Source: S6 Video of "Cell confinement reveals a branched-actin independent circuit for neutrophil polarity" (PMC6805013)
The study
The authors use human neutrophil-like cells (differentiated HL-60) and combine gene knockouts with mechanical perturbations to test what branched actin assembly does in cell polarity. WAVE-null cells lack HEM1, and with it the WAVE complex, an activator of Arp2/3-driven branched actin assembly.

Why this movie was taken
It compares wild-type and WAVE-null cells squeezed to two degrees in a PDMS device on fibronectin-coated glass. Top row: weak confinement (chamber height 5–9 µm); bottom row: strong confinement (below 5 µm). Left: wild type; right: WAVE-null. Cells express PakPBD-mCitrine (greyscale), a biosensor that binds active Rac; there is also some background signal in the cytosol. The medium contains caged chemoattractant (fMLP), released by UV light at about 0–20 s in these experiments; UV can raise the image background then. Each frame is a single confocal plane, one every 10 s, with printed times from 0 to 200 s. No scale is given.

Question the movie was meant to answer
How do cell shape, protrusions and the distribution of Rac activity behave after chemoattractant release, with and without the WAVE complex, at each degree of confinement?

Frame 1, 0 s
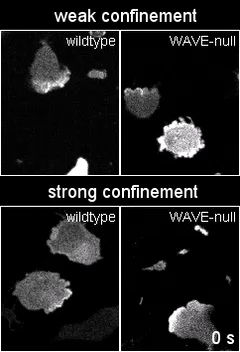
A neutrophil senses fMLP through a G-protein-coupled receptor, and downstream signalling activates Rac at the leading edge. There Rac normally recruits the WAVE complex, which drives Arp2/3 to build the branched actin of a sheet-like lamellipodium, while myosin contractility retracts the rear. Work in these cells suggests that actin and membrane tension feed back on Rac, helping to keep one front. Removing HEM1 cuts the main link from Rac to branched actin, so the movie asks whether Rac can still be focused into a front, and whether squeezing the cell changes the answer.

Before any response to uncaging can have developed, several cells are already polarised. The weakly confined wild-type cell has a tapered rear and a broad front rimmed with PakPBD. Of its WAVE-null counterparts, one carries the sensor on a scalloped row of knobs along one side, and the other has knobs all around, suggesting blebs or stubby protrusions replacing a lamellipodium. Under strong confinement, the wild-type cells are spread and ragged, with modest local enrichment, whereas the WAVE-null cell concentrates PakPBD along one broad, smooth edge. Active Rac can therefore be asymmetric without WAVE. Expression differs between cells, so each edge is best judged against its own cytosol.

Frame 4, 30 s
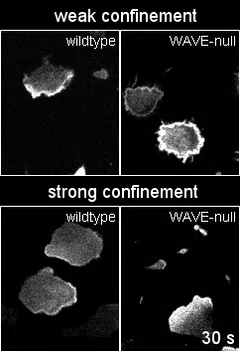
Released fMLP is probably now driving Rac activation at the membrane, and the genotypes differ in where it goes under weak confinement. By 20 s the wild-type cell has spread its front and pulled in its tapered rear, and PakPBD forms a sharp band along the leading edge only, consistent with branched actin pushing one lamellipodium while the rear contracts. Both WAVE-null cells instead gain PakPBD around most of the perimeter by 30 s, about three quarters of it in one, including its formerly unlabelled smooth side, and over 90% in the other, whose cytosol dims, as expected if sensor moves to the membrane. They barely spread and grow thin spikes, probably filopodia. Rac activation therefore does not need WAVE, but at this stage it is not restricted to one front.

Strongly confined wild-type cells smooth their ragged margins, push out rounded lobes and gain thinner, patchier rims. The strongly confined WAVE-null cell retracts its rear and keeps Rac asymmetric, extending the active edge from its original front onto bleb-like lobes. Squeezing may thus substitute for WAVE in keeping polarity, though this is one cell.

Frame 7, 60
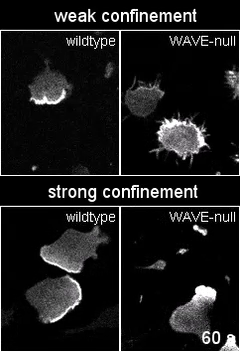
The strongly confined wild-type cells are now settling competition between Rac patches in favour of one front each. In the lower cell, two separate PakPBD patches spread along the edge and join into one arc by 60 s, while its unlabelled lobe is absorbed. The upper cell loses its opposite rim, and that side retracts into knobby tails. Positive feedback at the front, with tension or myosin suppressing other sites, would explain this. The weakly confined wild-type cell narrows its front and advances, trailing a thin tail.

Weakly confined WAVE-null cells lengthen their spikes but hardly move. One loses PakPBD from its smooth side again, so its perimeter-wide Rac activation was transient; the other keeps a broad, uneven rim.

The strongly confined WAVE-null cell drains PakPBD from its broad edge and concentrates it in rounded, bleb-like lobes at one end, behind which the body narrows. Rac can thus refocus without WAVE, probably on pressure-driven protrusions, though thicker or folded membrane could exaggerate the lobes' signal.

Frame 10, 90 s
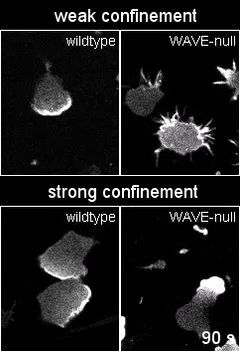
The strongly confined WAVE-null cell now turns its refocused polarity into movement. Its lobes bulge sideways by 70 s, then round into one PakPBD-rich cap that moves forward, while the neck lengthens and the rear margin follows. Pressure from rear contraction probably inflates the cap, with squeezing supplying traction, but the sensor shows neither myosin nor pressure.

Under weak confinement, WAVE-null cell bodies stay almost still. Active Rac retreats from much of the lower cell's rim into two clusters of lengthening spikes, and the other cell's spikes gather into tufts. Rac can thus be patchy here without producing a productive front. The wild-type cell advances steadily, becoming a teardrop because its tail tip stays put, probably adhered.

The strongly confined wild-type cells keep single fronts, and the upper one draws in its tails. As they meet, the lower cell loses PakPBD beside the contact, while the upper cell keeps a strong rim right up to it, so contact alone does not switch Rac off. The lower cell's far end fades too, so its front is probably just narrowing.

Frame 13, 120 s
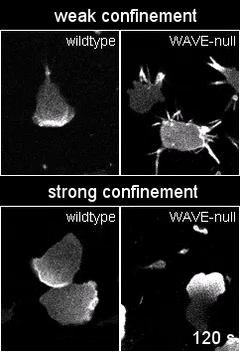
The strongly confined WAVE-null cell keeps its active Rac at one end while remodelling the front. Its round cap advances, then widens after 100 s into two broad lobes, with PakPBD grading back into a shrinking body and the neck disappearing. Cytoplasm is probably being driven forward from a contracting rear; the lobes' smooth outlines fit pressure-driven expansion, although WAVE-independent actin assembly could contribute.

Under weak confinement, WAVE-null Rac stays tied to spikes: the lower cell thins one tuft and concentrates PakPBD in the opposite one, yet its body goes nowhere, while the upper cell's body starts to creep slowly toward its spikes. The wild-type cell keeps advancing, dim lateral flaps now extending past its flattened PakPBD band, and its tail swelling begins to follow, so adhesion there is yielding.

In the strongly confined wild-type pair, the upper cell absorbs its last side tails and still keeps PakPBD up to the contact. The lower cell's smooth front breaks into ragged patches, suggesting locally uneven Rac activity and protrusion within one persistent front.

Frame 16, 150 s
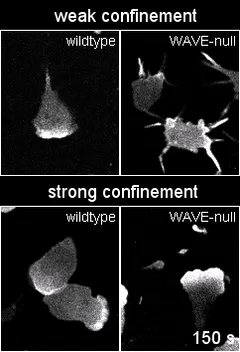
The strongly confined WAVE-null cell broadens its front while its rear narrows, ending in a fan-and-tail shape much like the weakly confined wild-type cell. Its two lobes become a wider, scalloped edge, and PakPBD grades backward into a thin tail. Rac can thus sustain a wide front without WAVE, and the small scallops suggest many local bulges rather than one large bleb; pressure or WAVE-independent actin could drive them.

The lower strongly confined wild-type cell resolves its ragged front. PakPBD fades from one corner by 140 s, and the surviving front pushes out as a rounded lobe, so local competition still operates within an established front. The weakly confined wild-type cell keeps advancing, its tail now following.

Under weak confinement, the lower WAVE-null cell loses one spike cluster, and PakPBD-rich knobs return around much of its perimeter, so its earlier concentration in one tuft did not last. The other cell draws in its side corners, lengthens and creeps toward its PakPBD-rich spikes, about a quarter of its width since 90 s; from 140 s a thin strand joins its tapering rear to the lower cell. The spikes may be pulling it, or its own contracting cortex may be, but it forms no broad advancing front.

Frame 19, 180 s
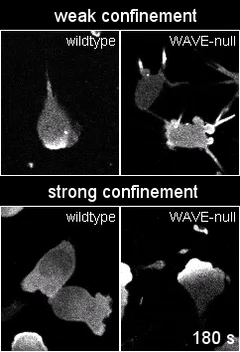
The strongly confined wild-type cells lose their sharp Rac fronts and almost stop moving, though they keep their overall orientation. The lower cell's PakPBD rim fades by 160 s and its front frays; the upper cell's rim fades over the next 20 s as its front splits into two lobes. Rims about two and a half times as bright as the cytosol at 150 s fall below twice by 180 s, and both bodies stall by about 170 s, as expected if active Rac was sustaining their advance. A cell entering nearby keeps a clear rim, so this is probably local Rac turnover rather than loss of the chemoattractant response everywhere; in other work on HL-60 cells, negative feedback acts locally on Rac at the front (PMC10553818).

The strongly confined WAVE-null cell advances and refocuses: its scallops merge into a dome, then a new lobe emerges by 170 s and retains PakPBD while one shoulder dims. Competition within a front can therefore operate without WAVE.

Under weak confinement, the wild-type cell similarly restricts PakPBD to a narrower front beside a dim flap. The lower WAVE-null cell withdraws several spikes and swells rounded, probably bleb-like PakPBD-rich knobs, yet neither WAVE-null body travels appreciably.

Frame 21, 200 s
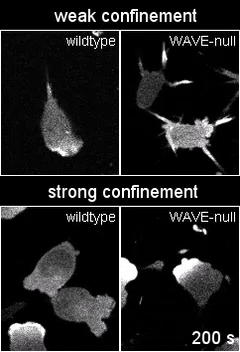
The strongly confined WAVE-null cell is now steering by relocating active Rac within its front. PakPBD drains from the middle of the leading edge and concentrates at one shoulder, toward which the body shifts and where a small knob, probably a bleb, appears by 200 s, while the opposite shoulder stays dim and the tail shortens. A partly visible neighbour also pushes out a PakPBD-rich round lobe, so this polarity is not unique to one cell.

The weakly confined wild-type cell turns too: its formerly dim flap gains PakPBD and becomes part of the front, so the narrowing was temporary.

Weakly confined WAVE-null cells remain nearly stationary. The lower cell's round knobs shrink into crumpled clusters, fitting bleb retraction, while PakPBD rises in the strand joining it to the upper cell; the upper cell, now elongated, gains PakPBD in one spike and loses it from another.

The strongly confined wild-type pair keeps its orientation without sharp rims and barely moves, yet the entering neighbour advances behind a strong one, supporting local Rac turnover. Overall, strong confinement accompanies unified WAVE-independent Rac polarity and movement, but not a wild-type lamellipodium.

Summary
In neutrophils, fMLP receptors activate Rac, which normally acts through WAVE and Arp2/3 to build a lamellipodium while myosin retracts the rear. Under weak confinement, the wild-type cell sharpens one PakPBD-rich front by 20 s, advances as a teardrop while its tail lags, and turns by 200 s, travelling about one and a half body widths. WAVE-null cells label most of their perimeter by about 30 s. Their active Rac then breaks into patches tied to lengthening spikes and, in one cell, transient knobs. Their bodies move little: one shifts about 0.2 of its width, and the other elongates and creeps about 0.4 of its width toward its spikes.

Under strong confinement, wild-type cells resolve competing patches into single fronts by 60 s. The lower cell's front becomes ragged from about 120 s; both cells lose their sharp rims by 180 s and almost stop moving, although they stay oriented. The strongly confined WAVE-null cell moves its active Rac from one broad edge into rounded lobes by 60 s. It then advances behind a cap, forms a fan with a tapering rear by 150 s, and shifts Rac to one shoulder by 200 s, travelling about one body width. Pressure from rear contraction probably drives its smooth lobes: in the study's S9 movie, a confined WAVE-null cell pushes out front bulges with little F-actin beyond its dense cortex, as blebs do.

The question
The movie answers much of it. Under weak confinement, cells without WAVE replace the lamellipodium with spikes and knobs. They still activate Rac, sometimes asymmetrically, but do not hold it in one productive front (60, 120 and 200 s, against the wild-type cell). Under strong confinement, a WAVE-null cell keeps Rac at one end and moves (60–200 s), so WAVE is not essential for polarity there. The study's S7 movie supports confinement as the cause: when the chamber rises from 4 to 6 µm, WAVE-null cells lose broad PakPBD-rich lobes for spikes, and they regain lobes when squeezed again. Wild-type cells polarise at both degrees of confinement, with less stable rims when squeezed. Few cells are shown, some are polarised before any response to uncaging, and no pre-release period, myosin or tension is shown, so frequency and mechanism remain open.

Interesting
1. Spikes of weakly confined WAVE-null cells are rich in PakPBD (120–200 s). PAK's binding domain can also bind active Cdc42 (PMC3731272), so they may report Cdc42 rather than Rac alone. PakPBD-rich spikes are already present before fMLP in unconfined WAVE-null cells (S4 movie), so they need not be a response to it. The enrichment is clear; its cause is uncertain, and a thin spike is mostly membrane. Test with Rac- and Cdc42-specific FRET sensors, a membrane marker and formin inhibition.

2. One weakly confined WAVE-null cell elongates and creeps toward its PakPBD-rich spikes at 90–160 s, its rear later joined to a neighbour by a strand. The movement is clear but small. Adherent spikes may pull the body slowly, or its cortex may contract toward anchored spikes; confidence is low with one cell. Test with integrin blocking, myosin inhibition and traction measurements.

3. Strongly confined wild-type cells lose their rims at 160–180 s and stall while a neighbour keeps a rim. The loss is clear. Local Rac turnover or cell-specific adaptation seems likelier than loss of fMLP everywhere: negative feedback acts locally on Rac in HL-60 fronts (PMC10553818), and a confined wild-type cell in the S12 movie loses its rim and later rebuilds one at another site. Contact or damage is still possible. Test with longer movies, isolated cells and repeated uncaging.

